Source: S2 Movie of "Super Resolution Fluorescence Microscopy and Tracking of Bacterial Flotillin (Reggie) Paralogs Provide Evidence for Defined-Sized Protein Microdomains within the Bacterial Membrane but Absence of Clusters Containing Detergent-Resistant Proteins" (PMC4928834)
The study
The authors use super-resolution and time-lapse fluorescence microscopy in live Bacillus subtilis to examine the size, arrangement and movement of flotillins, a conserved family of membrane proteins. B. subtilis has two flotillin paralogs, FloA and FloT.

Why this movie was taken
It is part of the basic description of flotillin dynamics; a companion movie shows the other paralog. The cells are in late exponential growth and express FloA fused to the yellow fluorescent protein YFP from the original floA gene locus; the fusion is reported to be functional. Cells lie on a coverslip under an agarose pad. There is a single greyscale channel, in which bright signal is FloA-YFP; several cells are in view. The caption gives 400 ms between frames and playback at 6 frames per second; the text and methods describe slightly different intervals (about 0.3 to 1 s), so exact timing is a little unsure. There are 20 frames. No clock or scale bar is visible in the frames checked.

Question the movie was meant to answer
How is FloA-YFP signal distributed in the cells, and does its position change from frame to frame, and if so by how much?

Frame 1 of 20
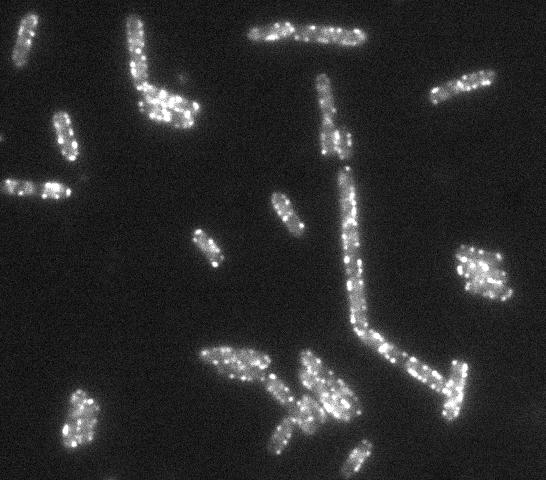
These Bacillus subtilis rods come from a growing culture, some alone and some still joined in chains, and each carries FloA gathered into many discrete assemblies rather than spread evenly over its membrane. FloA is a flotillin. From other work, flotillins attach to the inner face of the plasma membrane, and FloA oligomerises through repeats in its C-terminal coiled-coil region, forming about 13 foci per cell (PMC4409396). Flotillins have been linked to membrane organisation, fluidity and cell wall synthesis (PMC7360373), though how they act is debated. Because FloA-YFP is made from its own locus and is reported to be functional, its abundance and pattern should be close to natural.

In this frame nearly every cell has several to a dozen or more FloA foci, many along the lateral edges, as expected for a membrane protein, with others over the cell face and some near poles or cell junctions. No single site holds most of the protein. The foci differ in brightness, probably because some hold more FloA or because neighbours merge below the resolution limit. The brightest are clipped by the display, so neither their true size nor their FloA content can be read here. The weaker haze between them could be dispersed FloA, out-of-focus foci or autofluorescence.

One frame cannot show mobility. The coming frames, under a second apart, test whether these assemblies stay anchored or move within the membrane, and how far.

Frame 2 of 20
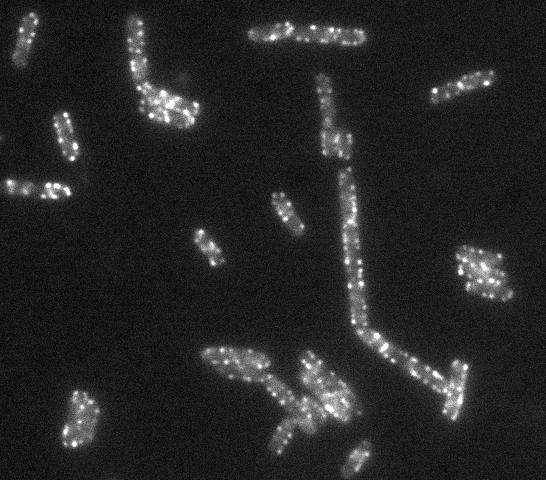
Most bright FloA assemblies have barely moved, and only a minority have shifted, over roughly 0.4 s. Of the forty brightest foci, about four in five reappear within half a focus width and nearly all within one focus width, which is about a quarter of the cell's width. The cells stay put as well. In the long chain, several foci on opposite sidewalls, and one near a pole of a neighbouring single rod, keep their places. The rod crossing the chain's end also keeps most of its pattern. Its nearly continuous edge, like a merged patch in another rod, looks more broken now partly because fewer foci are clipped by the display.

Dimmer foci are less steady: counting all of them, about one in six has no focus within a focus width in the next frame. So FloA does move within the membrane, but its brighter assemblies move in small steps. Such undirected changes would fit slow diffusion of whole FloA oligomers, with larger or transiently confined ones slowest. Exchange of subunits, or foci moving around the cell's curve out of focus, could also alter brightness. Crowded foci cannot be matched with certainty, and the general dimming is probably bleaching, so a fainter focus need not have disassembled.

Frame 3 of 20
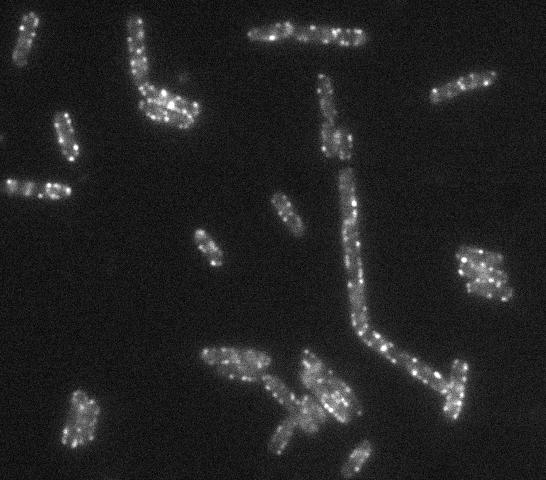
Most bright FloA assemblies still hold their places, but a few that held are now lost, so staying put can be temporary. The focus near the pole of the single rod beside the long chain, which held its place over the last interval, is now gone. Along the straight part of the chain, the bright signal at one cell junction fades and sidewall foci above the bend merge into a streak, although the brightest end of that streak has not moved. In the chain's lower arm several bright foci stay within about a focus width, as do most of the forty brightest foci across the field. The crossing rod's edge signal separates into distinct foci.

Neighbouring foci show no shared direction, which favours diffusion with variable mobility over transport. In other work, MreB patches linked to wall synthesis move only tens of nanometres per second (PMC7360373), too little to see over one interval, so the larger shifts here probably do not reflect that machinery. Overall dimming continues, probably from bleaching, so lost foci may have bleached, left focus or dispersed.

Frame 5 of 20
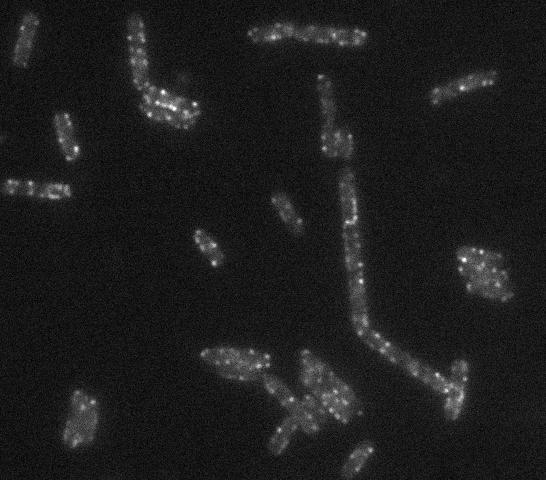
FloA assemblies largely keep their places over about 0.8 s: roughly two thirds of the brightest foci still have a focus within half a focus width, and nearly all have one within a focus width. In the packed group of cells to the outer side of the long chain, one bright focus at the edge keeps its place throughout, as do one near a pole of a short isolated rod and one on the chain's sidewall above the bend.

Farther up the chain's straight part, two bright sidewall foci give way to an almost continuous line that turns the corner onto the membrane at a cell junction, where a weaker signal was already present. FloA can therefore occupy the junction membrane as well as the sidewall. The line is probably several assemblies too close to resolve, or mobile ones smeared during the exposure, rather than a stable filament.

In the single rod beside the chain, a focus reappears near the pole that had lost one, but more than a focus width inward, so FloA has either moved back toward that pole or come into focus. That rod dims overall, as all cells do, and bleaching means this cannot be read as disassembly. Together, the mix of held and changing foci fits diffusion with temporary confinement, though the cause of confinement is unknown here.

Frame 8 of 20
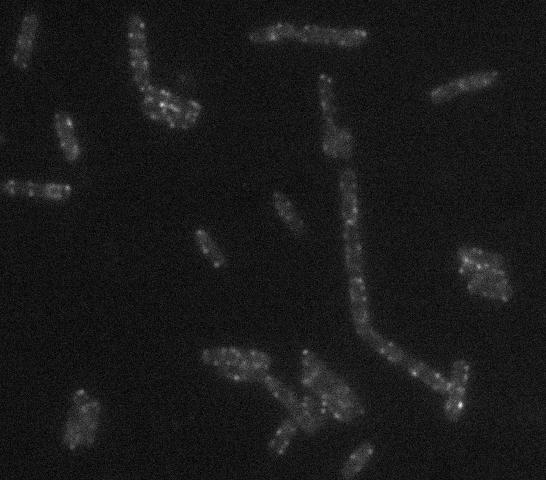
FloA assemblies continue to move on two timescales over this roughly 1.2 s: about two in five of the brightest foci still have a focus within half a focus width, while the rest have shifted or gone. At the junction in the long chain, the continuous line breaks up within a frame or two into sidewall foci, while a short band stays on the junction membrane. That strengthens the reading that mobile or crowded assemblies made the line, not a stable filament.

In the crossing rod, the edge signal separates into foci, and one near a pole doubles in brightness within one frame, becoming the brightest in that cell, then stays for another frame. Bleaching cannot brighten a focus, so assemblies probably converged there or one moved into focus.

Other assemblies barely shift. The sidewall focus above the chain's bend holds its place although it dims to under a third and then partly recovers. A sidewall focus near the chain's crossed end also holds, as do the dimming edge focus in the packed group on the chain's outer side and a polar focus in a short rod. Another, just past the chain's bend, lasts most of the interval before fading. Temporary confinement still fits, although bleaching is now strong enough that disappearances say little about FloA turnover.

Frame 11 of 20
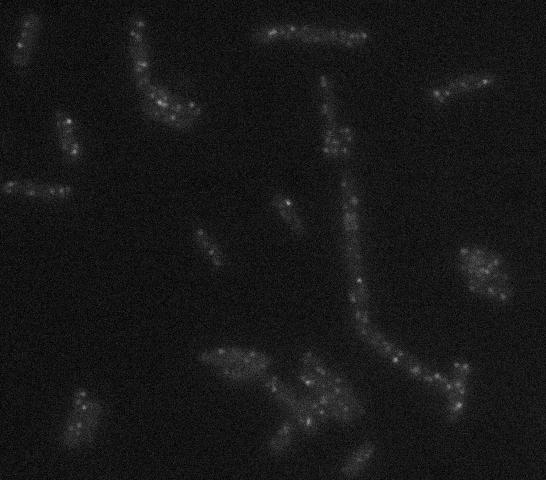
Some FloA assemblies stay confined over this roughly 1.2 s while others rearrange. In the chain, the sidewall focus above the bend keeps its place throughout, roughly doubling in brightness over two frames before fading again. A focus in the lower arm appears by the next frame and then holds, as does one in the packed group below the chain. In the single rod beside the chain, a focus brightens about threefold without changing place. Brightness can therefore change without much displacement, probably as assemblies meet and separate, exchange subunits or shift in depth.

At the chain junction, the short transverse band is still present one frame on. It is about twice as long as a focus is wide, so it spans roughly half the cell, and FloA has now occupied this junction for most of the movie so far. The band then weakens and breaks up.

That loss coincides with a change seen in many cells at once: edges soften and foci line up along the middle. This probably reflects a slight focus shift that brings FloA on the cell face into view, rather than coordinated relocation. It means that neither the lost band nor the weakening of the crossing rod's bright focus in the same frame shows that FloA left those sites.

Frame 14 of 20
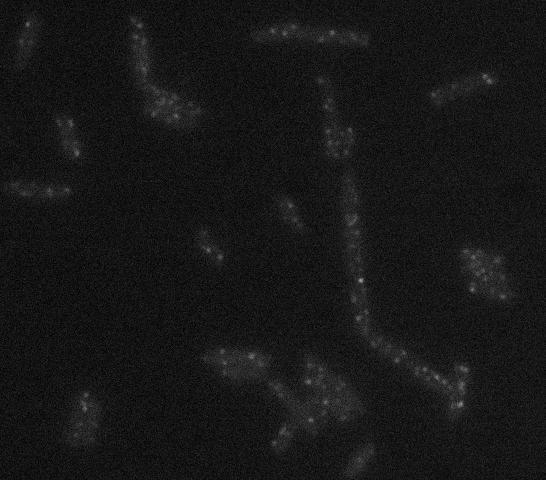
A few FloA assemblies stay confined far longer than most. The sidewall focus above the chain's bend holds its place through another roughly 1.2 s and remains bright. A focus has been found within about a focus width of that site in every frame so far, some 5.2 s, and the same is true of the sidewall site near the chain's crossed end. Between single frames most bright foci still shift by less than half a focus width, but over the whole interval only about a third keep a focus that close. The persistence at these sites argues that local binding, crowding or a large oligomer slows FloA, or that successive assemblies are caught there. This movie cannot say which.

Just past the bend, the brightest focus in the lower arm is lost by the next frame, and other foci then appear along that stretch. In the crossing rod, the bright focus near one pole splits, weakens and then returns close to the same spot. A small isolated rod gains a bright focus near one pole, then shows two separate foci. Such reversals fit assemblies meeting, separating or changing depth, rather than steady growth or one-way transport. The held focus in the packed group below the chain mainly dims, probably through continued bleaching.

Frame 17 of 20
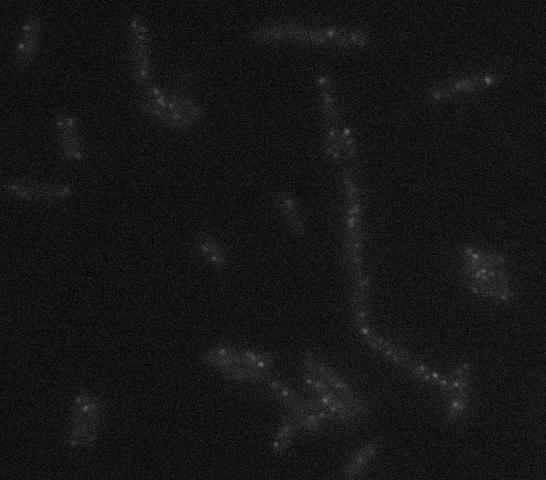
The long-held FloA assembly above the chain's bend is no longer detectable: it is bright at the start, then falls to about a tenth within about 0.4 s. Many cells blur in the same step, when the brightest foci typically lose about half their contrast, so a focus shift is probably part of the cause. The drop here is steeper than for most other foci, however, and bleaching of many YFP copies would usually dim a focus gradually, so local release, dispersal or movement in depth may add to it. The movie cannot separate these, and the loss does not prove that confinement ended.

Other sites keep their signal. In the crossing rod, a focus near one pole persists, moving by roughly a focus width in the first two frames and then staying, as its neighbours rearrange. The lower arm beside it keeps a row of shifting foci. A new focus brightens at the bend in the last frame.

In the packed group below the chain, a central focus vanishes and a similar one later returns to almost the same place. The isolated rod keeps a focus near its pole for two more frames, after which it shifts inward or is replaced. FloA may revisit some sites or move through focus, but whether the same assemblies return cannot be determined.

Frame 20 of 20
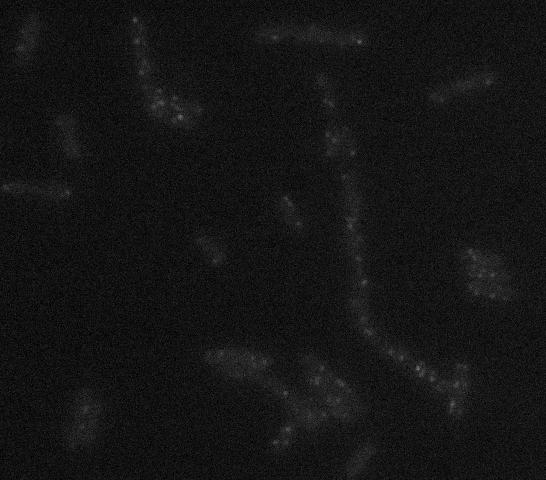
FloA assemblies keep rearranging to the end, with some held for several frames. In the crossing rod, the focus near one pole stays within about a focus width for the full 1.2 s. The bend focus holds its place too, but dims after one frame, probably through bleaching or loss of FloA. On the sidewall above it, a focus strengthens and then holds within about a focus width of the long-occupied site, so signal there recovers after the loss noted earlier.

Elsewhere, the central focus of the packed group below the chain holds for one frame and is then lost as several foci appear nearby. In the lower arm, bright foci blur into streaks and then sharpen again. The upper curved group gains clearer foci, which bleaching cannot explain; assemblies meeting or entering focus could.

Overall, FloA occupies many dispersed sites. While the signal was still strong, bright assemblies mostly shifted by less than half a focus width in 0.4 s, and the pattern changed over about one to two seconds. Slow diffusion with temporary confinement fits best. In these last frames foci are harder to match, but the signal is weak and focus varies, so this need not mean faster movement, and lifetimes cannot be estimated.

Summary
FloA is a membrane-associated flotillin. In other work flotillins oligomerise and are linked to membrane fluidity and cell wall synthesis (PMC4409396, PMC7360373). In these *B. subtilis* rods it forms many discrete assemblies per cell, visible along the sidewalls, over the cell face and near some poles and junctions (0 s). While the cells barely move, most bright foci stay within half a focus width over 0.4 s and a minority shift or vanish. These small changes add up: the fraction of bright foci with a focus still that close falls from about three quarters after 0.4 s to about half after 0.8 s and a quarter after 2 s.

A few sites stay occupied far longer. One on the sidewall above the long chain's bend holds signal from the first frame to 5.2 s while its brightness falls, triples and falls again. It is lost at 5.6 s, as many cells blur, and signal is back near that place by 7.2 s. A junction in the chain carries FloA for about the first 3 s. Neighbouring foci share no direction, which fits slow diffusion with temporary confinement.

Fluorescence falls by almost 90%, mainly by bleaching, and field-wide focus changes near 3.6 and 5.6 s add to this. The dimming therefore does not show FloA loss or disassembly.

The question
FloA-YFP is distributed as multiple foci per cell, with weaker signal between them and no single preferred site (clearest in frames 1 to 3). Its position does change, but mostly in small steps. Bright foci typically move about a quarter to a third of a focus width between frames, probably under 0.1 micron if the cells are about 1 micron wide. Over nine in ten have a focus within one focus width in the next frame. Dimmer foci are less steady. Larger rearrangement takes one to a few seconds. In the companion FloT movie, taken at the same stated interval, the pattern changes much less over 3 s, so bleaching and noise alone do not explain the change in FloA.

The movie answers the distribution and the presence of movement clearly, but the distance only partly. It has no scale bar, the interval is uncertain, and matching each focus to its nearest neighbour underestimates fast movement. Bleaching and defocus weaken later frames, so diffusion coefficients, true assembly sizes and lifetimes cannot be read here.

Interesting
1. FloA signal stays at one sidewall site above the bend for over 5 s, changes several-fold in brightness without moving, disappears and returns nearby (frames 1 to 20). That membrane patch may trap successive FloA assemblies, or one assembly may exchange subunits and change depth. Confidence is low to moderate for confinement and low for trapping. Sparse photoactivatable FloA tracked in TIRF, with maps of revisited sites compared against simulated diffusion, would test this.

2. FloA occupies one junction membrane for about 3 s, as a line turning onto it from the sidewall (frame 5) and then as a transverse band spanning about half the cell (frames 8 and 9). The band is lost in the same step as a focus shift, so its true duration is unknown. Assemblies may exchange between sidewall and septum, although overlap in depth could mimic this. Confidence is moderate. Two-colour imaging with a membrane dye and a division protein would show whether septa are closed and whether FloA lingers there.

3. Some foci stay distinct late, as in the chain's lower arm (frame 20), while other cells are nearly dark. Assemblies may differ in copy number or exchange subunits, but uneven illumination or focus is equally plausible. Confidence is low. Stepwise bleaching counts and single-focus FRAP, with illumination calibrated, would separate these.

